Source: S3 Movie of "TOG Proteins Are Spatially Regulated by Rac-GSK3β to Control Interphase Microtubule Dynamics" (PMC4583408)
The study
The authors use Drosophila S2 cells, RNAi and mutant proteins to ask how Msps (XMAP215 family) and Orbit (CLASP family) contribute to interphase microtubule dynamics.

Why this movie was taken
Endogenous Msps is depleted by RNAi and the cell expresses Msps-GFP 3K3A, in which a conserved C-terminal motif, EKDWVR, is changed to KKKAAA. Microtubules are labelled with tRFP-α-tubulin. The single greyscale panel is presumably the tubulin channel; no separate GFP panel is shown. Live TIRF imaging of a cell on concanavalin A-coated glass, 1 frame per second for 4 min; the printed counter runs 0 to 240 (taken as seconds). Scale bar 5 µm. Coloured circles, numbers and lines are overlays from hand tracking of individual peripheral microtubules.

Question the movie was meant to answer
How do individual microtubules at the cell periphery behave over time in a cell carrying this mutant Msps?

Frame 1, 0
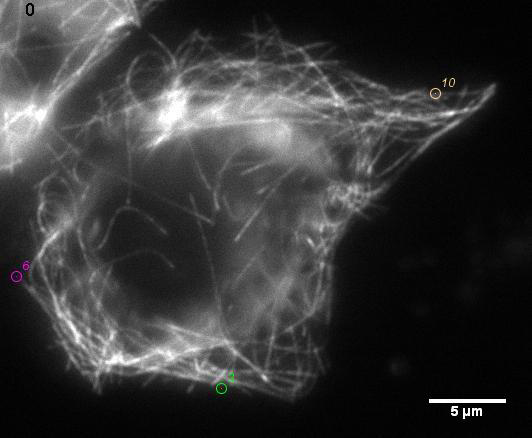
The system is the interphase microtubule array of a Drosophila S2 cell, whose filaments grow mainly by adding tubulin at plus ends and switch between growth, pause and shrinkage. Msps, an XMAP215-family protein, binds tubulin through its TOG domains. In other work, this family speeds plus-end growth, and losing Msps leaves S2 microtubules less dynamic, often paused and bundled. CLASP-family Orbit also regulates these transitions. Here the cell must rely on Msps with an altered C-terminal EKDWVR motif, so the tracked ends test whether that region is needed for normal dynamics; remaining endogenous protein and the mutant's level cannot be judged from this panel.

At the start, the cell holds abundant polymer. Microtubules crowd the periphery, many running along the cell edge in overlapping bundles and filling a tapered protrusion, while short ends project outward from the margin. The sparser middle, probably over the nucleus, shows single filaments, some with free ends and some bent into arcs, as would be expected if motors push them or growing ends meet obstacles. S2 interphase arrays are known to form largely without centrosomes, so the bright convergences are more likely bundles than organizing centres. Whether these ends are growing, paused or shrinking cannot yet be told.

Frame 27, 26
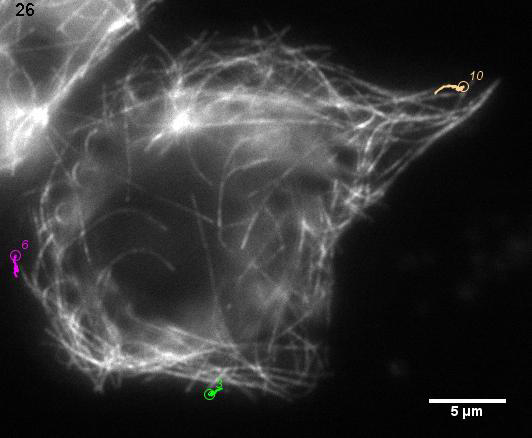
The peripheral plus ends, if these are the ends being tracked, are not locked in pause: they alternate short runs with near-stalls. The end in the protrusion advances about 1.3 µm in the first 9 s, then only about 0.5 µm by clock 26. The end beside the left margin moves, stalls, then resumes after about clock 13, while the lower one shifts mostly at the start and then hovers. Such bouts fit tubulin addition interrupted by pauses, so some growth probably persists with the mutant Msps. Sliding of whole filaments could contribute, though, and the markers lie about 0.5 µm outside the visible polymer, so which filament each one follows is not resolved. No sustained shrinkage appears in these three tracks.

Away from the edge, the array is rearranged mechanically. The bright crossing near the left margin tightens and then disperses by about clock 22, supporting a transient bundle over an organizing centre. Nearby filaments curl into small loops, probably bent by motors or around organelles. The two central arcs change shape while their free ends stay nearly in place, consistent with paused tips.

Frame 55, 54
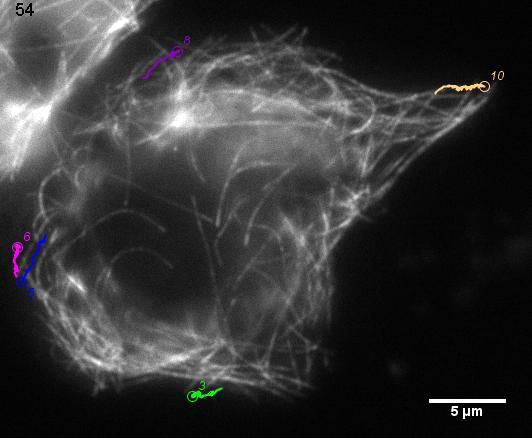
Peripheral microtubule ends now range from nearly still to fast within the same cell, so this cell does not impose one uniform state on its filaments. The end in the protrusion moves outward fairly steadily, about 1.4 µm in 28 s (roughly 3 µm/min), most simply by slow plus-end growth. The end below the cell jumps about 0.3–0.5 µm early, then creeps on, while the one beside the left margin gains only about 0.6 µm and is nearly paused after clock 45.

Two newly tracked ends show bursts. The upper one covers about 1.4 µm between clocks 35 and 40, then almost stops; the new left-edge one creeps until 45, then covers about 2.5 µm by 54. These bursts exceed 15 µm/min, fast for growth alone, so filament sliding or, if the lattice lies ahead of the end, shrinkage could explain them; the track lines hide the lattice.

The two central arcs keep their free ends in place, supporting long pauses. Near the protrusion's base, a filament bows into a hook, probably buckled by motors.

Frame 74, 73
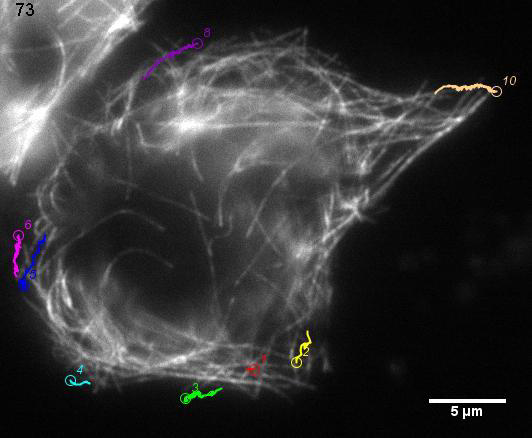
Several peripheral ends leave a pause and start moving again, so pausing in this cell is reversible. The upper end and the one outside the left margin barely move until about clock 60, then advance roughly 1.2 and 1 µm by clock 73. At 4–6 µm/min, this fits renewed tubulin addition better than the earlier bursts did. The protrusion end keeps creeping at about 2.5 µm/min, perhaps slowed near the protrusion tip. The left-edge end that had burst forward now nearly stalls; this does not tell us whether growth, sliding or shrinkage drove it.

A new end at the lower right covers about 2 µm with a brief stall around clocks 60–64, while one at the lower left starts slowly, then moves about 1 µm after clock 67. No tracked end shows sustained reversal.

Along the left side, a bowed filament is joined by parallel curved ones and a bright, short bundle fans into arcs, probably through motor forces. The two central arcs' tips remain paused.

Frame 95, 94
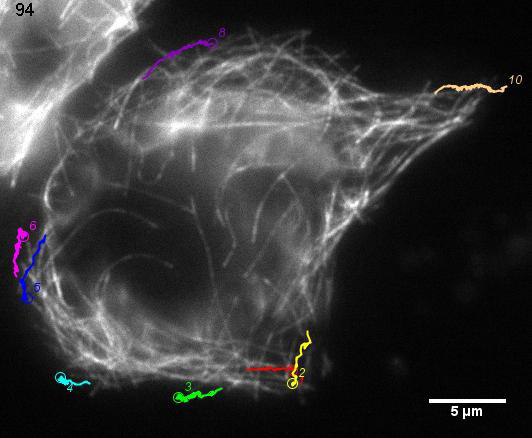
Peripheral ends still move in bouts, and several fall back toward pause after advancing, so mutant Msps leaves this cell with intermittent rather than sustained plus-end advance. The end at the lower right moves about 1.4 µm by clock 87, roughly 5–6 µm/min, and then stalls. The two lower-margin ends creep 0.4–0.7 µm, mostly before clock 84. The upper end averages about 3 µm/min. A newly followed end inside the bottom bundle jumps nearly 1 µm in about 3 s, slows, then speeds up again; sliding along neighbouring filaments could explain the jump as easily as growth.

The end outside the left margin retreats about 0.5 µm just after clock 80 and then partly recovers, perhaps a brief shrinkage or a sideways swing, not a sustained catastrophe. Tracking of the protrusion end stops after about clock 80, so its fate is unknown.

Inside, filaments near the left margin bow into a rounded loop, and by clock 94 a U-shaped loop hangs from the dense band into the sparse centre, probably under motor force. The upper central arc now moves: its tip withdraws about 0.5 µm while its crest shifts the same way, so the whole filament is more likely sliding than shortening at the tip. The lower arc's tip stays put.

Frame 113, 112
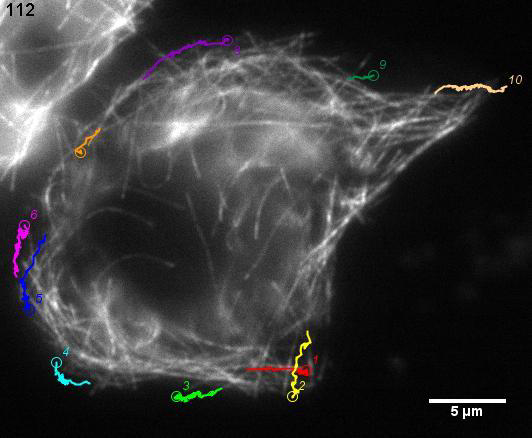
Peripheral ends again switch between pause and advance without shared timing, so these transitions look local to each filament. A newly followed end at the protrusion's upper base advances about 1.5 µm in 15 s, nearly steadily at 6 µm/min, as expected of growth. The upper end and the lower-left one wait until about clocks 100–103, then each gain roughly 1 µm at similar rates, the latter turning up along the margin. The end outside the left margin passes its earlier limit, so its retreat was brief. One new end facing the neighbouring cell covers nearly 2 µm in about 7 s, then stalls, which again suggests sliding as much as growth.

Inside, a kinked filament right of centre straightens by about clock 98 and then, after about 104, loses its lower stretch, leaving a shorter arch beside separate pieces. It may have broken, shortened, parted from an overlapping filament or lifted out of the TIRF layer. A loop curls up near the lower left, probably motor-driven. The upper central arc's tip drifts back another 0.3 µm or so as its filament keeps sliding, while the lower arc's tip stays in place.

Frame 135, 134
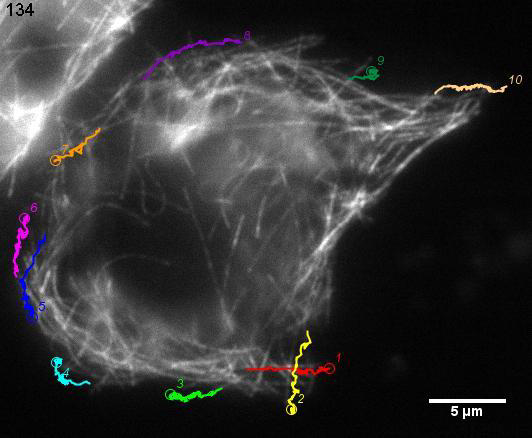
Peripheral ends again behave independently: some resume steady advance while neighbours stay paused, so mutant Msps still permits growth-like runs that this cell rarely sustains. The end facing the neighbouring cell stalls until about clock 116, then covers roughly 1.7 µm by clock 130, near 7 µm/min, and stops. That steadier pace fits tubulin addition better than its earlier burst. One lower-right end creeps outward 1.3–1.6 µm; the other gains about 1 µm by clock 127, then slips back about 0.3 µm, perhaps a brief shortening or a swing. Meanwhile the fan of filaments that filled the lower-right corner fades, by disassembly or lifting, so these two markers now run beyond any visible polymer. The ends at the lower left and the protrusion's upper base hover. The upper end's tracking stops around clock 125, so its fate is unknown.

Right of centre, a long arc appears by clocks 119–123 and then loses its middle, leaving a lower piece; movement out of the TIRF layer or breakage could explain it. A tubulin-poor oval widens near the top, probably an organelle that filaments bend around. The loop hanging into the sparse centre is pushed about 1.8 µm further in, near 5 µm/min, probably by motors or by filament growing against a restraint. The upper arc's tip slides back another 0.3 µm; the lower one stays fixed.

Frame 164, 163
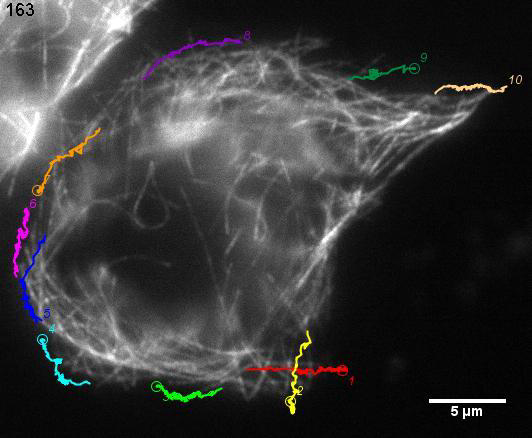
Peripheral ends keep switching independently, and the longest run of this interval follows a pause, so pausing here does not lock an end permanently. The end at the protrusion's upper base stays nearly still until about clock 139, then gains about 2.7 µm, reaching 8–9 µm/min after 148, a sustained run that fits renewed tubulin addition. The lower-left end moves along the margin at about 6 µm/min until 144, then mostly stalls. The end facing the neighbouring cell jumps 1.4 µm in 4 s as it turns along the edge, then slows, again suggesting sliding as much as growth. One lower-right end slips back about 0.5 µm after 144, a drift slow for catastrophic shrinkage. Tracking of both left-edge ends stops, so their fates are unknown.

Centrally, an open hook enlarges and closes into a teardrop, probably as a motor or continued growth feeds filament around a restrained end. The lower arc's tip remains paused; the upper arc now meets the loop, hiding its tip.

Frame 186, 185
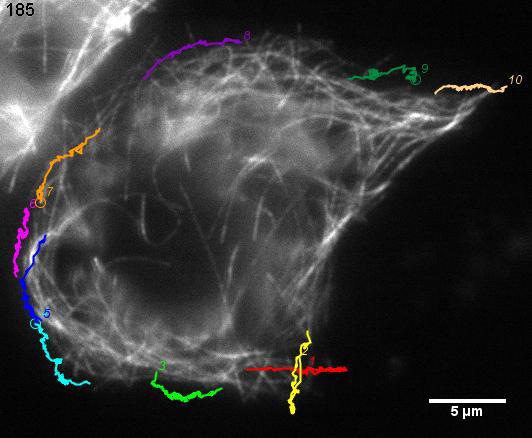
Two peripheral microtubules at the lower right may undergo catastrophe: their tracked ends make the first sustained retreat of the movie, as expected if this array can also depolymerise rapidly. Both ends withdraw along the paths they had advanced on from about clock 163, one by about 3 µm and the other by roughly 2.5 µm by clock 172, at about 15–20 µm/min, when tracking stops. That fits loss of tubulin from plus ends better than sideways swinging, although backward sliding is possible, and the filaments under the markers are too dim to confirm that polymer was lost. The earlier slow slip of one end may have been a prelude. Their near-synchrony could be chance or a shared local trigger.

Elsewhere, the ends stay slow. The lower-left one creeps about 1.1 µm, the one facing the neighbouring cell gains only about 0.8 µm with a brief setback, and the protrusion-base one hovers. The bottom end waits until about clock 174, then turns into the bundle.

Centrally, the teardrop lengthens to about clock 178. Its upper left limb then comes free of the filament it met, and by 185 the free end has slipped back about 1 µm while the opposite side bulges outward, opening a hook, probably as elastic bending is released. The lower arc's tip remains paused.

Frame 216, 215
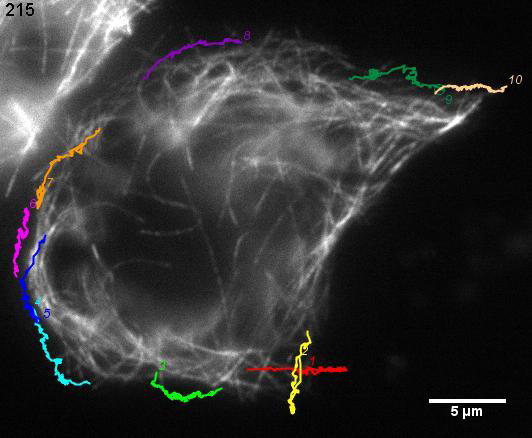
The peripheral ends mostly return to pause-and-advance, and the earlier fast retreats do not spread into visible cell-wide depolymerisation. The end at the protrusion's upper base stalls until about clock 200, then gains roughly 1.6 µm by 215. At 6–7 µm/min, this second escape from pause again fits renewed tubulin addition with the mutant Msps. The lower-left end advances about 1 µm along the margin by clock 191, where its tracking stops. The end facing the neighbouring cell creeps about 0.3 µm, then withdraws about 1.2 µm between clocks 188 and 198, near 7 µm/min. That is slower than the earlier retreats, so shortening, sliding or a swing all remain possible, and tracking then ends.

Centrally, the hook folds into a hairpin by about clock 202: its bend moves outward until it crosses the long oblique filament, and its free end travels about 2.3 µm around and down until about 210, then stops. The free arm shortens, so the filament is probably being drawn lengthwise around its own bend, although depolymerisation could contribute. The bright left limb, probably where the upper arc lay against it, disappears as the two part, leaving a gap from the upper arc's tip by clock 210. The lower arc's tip stays paused.

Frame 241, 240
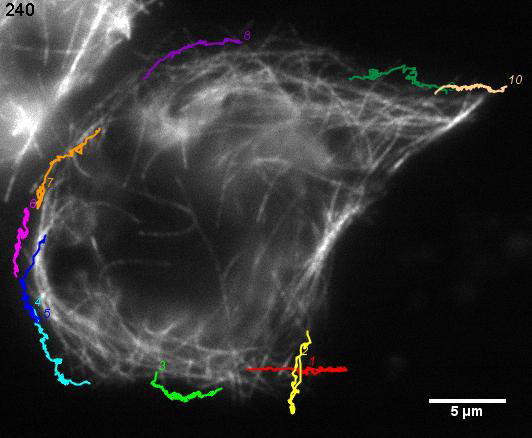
The tracked end at the protrusion's upper base is still creeping outward, about 0.5 µm in 7 s, when its tracking stops near clock 222, so its last run tails off without a seen pause or retreat. No peripheral end is followed after that, and how the array's plus ends behave in the last 18 s is not reported.

The central filament, by contrast, has come to rest. It stays folded as a hairpin across the long oblique filament, with its free end and bend almost unmoved since the start of this interval, so the earlier sliding has stopped. The upper arc's tip lies just above its free end, and the lower arc's tip remains fixed.

The clearest remaining change is mechanical. Near the top, a straight bundle broadens and spreads into a curved band beside a tubulin-poor oval, most quickly after clock 236, probably as motors or an organelle push it. Along the right margin, the long edge bundle thins below the protrusion and compacts lower down, which sliding or lifting from the glass could explain as well as local disassembly.

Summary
The interphase microtubules of this S2 cell probably exchange tubulin at their ends while the filaments are bent and moved, probably by motors. With Msps-GFP 3K3A replacing most endogenous Msps, assuming the knockdown worked, tracked peripheral ends alternated between near-stalls and short advances from clock 0 until tracking stopped near 222, without shared timing. Growth-like runs reached about 4–9 µm/min. The end at the protrusion's upper base advanced around 97–112, 148–163 and 200–215, with pauses between, netting about 6.5 µm. Two lower-right ends retreated 2.5–3 µm between 163 and 172, probably catastrophes, and the end facing the neighbouring cell withdrew about 1.2 µm between 188 and 198, but the array did not collapse. The fan of filaments in the lower-right corner faded, mostly between 90 and 120.

Away from the edge, filaments bowed, looped and joined or left bundles. A filament loop entered the sparse centre by 94, was pushed inward to form a teardrop by 163, came free at one end near 178 and folded into a hairpin by about 202 that stayed to 240. The lower central arc's tip stayed nearly fixed throughout. The upper arc's tip held still until about 73, then drifted back, about 1.7 µm by the end, with its crest moving the same way at first, as expected of a sliding filament.

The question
As tracked, peripheral microtubules in this cell are intermittently dynamic: they pause often, escape pause, advance in bouts and occasionally withdraw fast. The movie answers the descriptive question partly. Tracks at 73, 112 and 185 show clusters of nearly stationary positions separated by runs; 163–172 shows the two retreats. Many markers lie about 0.5 µm or more outside the visible polymer, whereas those in the control movie sit on visible tips, so growth, shrinkage and sliding are not always separable here, and hand-picked ends may not represent the array. The control movie also shows hovering ends and withdrawals, including one of about 2 µm, but one cell each cannot say whether pausing is excessive. Without a depleted cell or GFP panel, rescue cannot be judged either. A swap with S2 is unlikely, because that file shows a different cell, with the track numbers its caption describes.

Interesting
1. Two neighbouring lower-right ends retreated almost together (163–172). A local catastrophe trigger, such as cortical kinesin-13 or edge contact, is possible, but with two events chance is equally plausible. Low confidence. Test: map many catastrophes for clustering, then deplete KLP10A.

2. The lower central arc kept its tip nearly fixed for 240 s while peripheral ends moved. Central microtubules may be stabilised or capped, or this may be a minus end. I am confident of the immobility, not the cause. Test: label EB1 and Patronin, and stain for acetylated tubulin.

3. Some ends jumped faster than 15 µm/min, including a left-edge end (45–54) and the end facing the neighbouring cell, and the central hairpin looks like a filament drawn around its own bend. Filament sliding, which kinesin-1 drives in Drosophila neurons in other work (PMC4739764), may add to apparent growth. Moderate confidence. Test: photoconverted tubulin marks with EB1 imaging, with and without kinesin-1 RNAi; moving marks would indicate sliding.

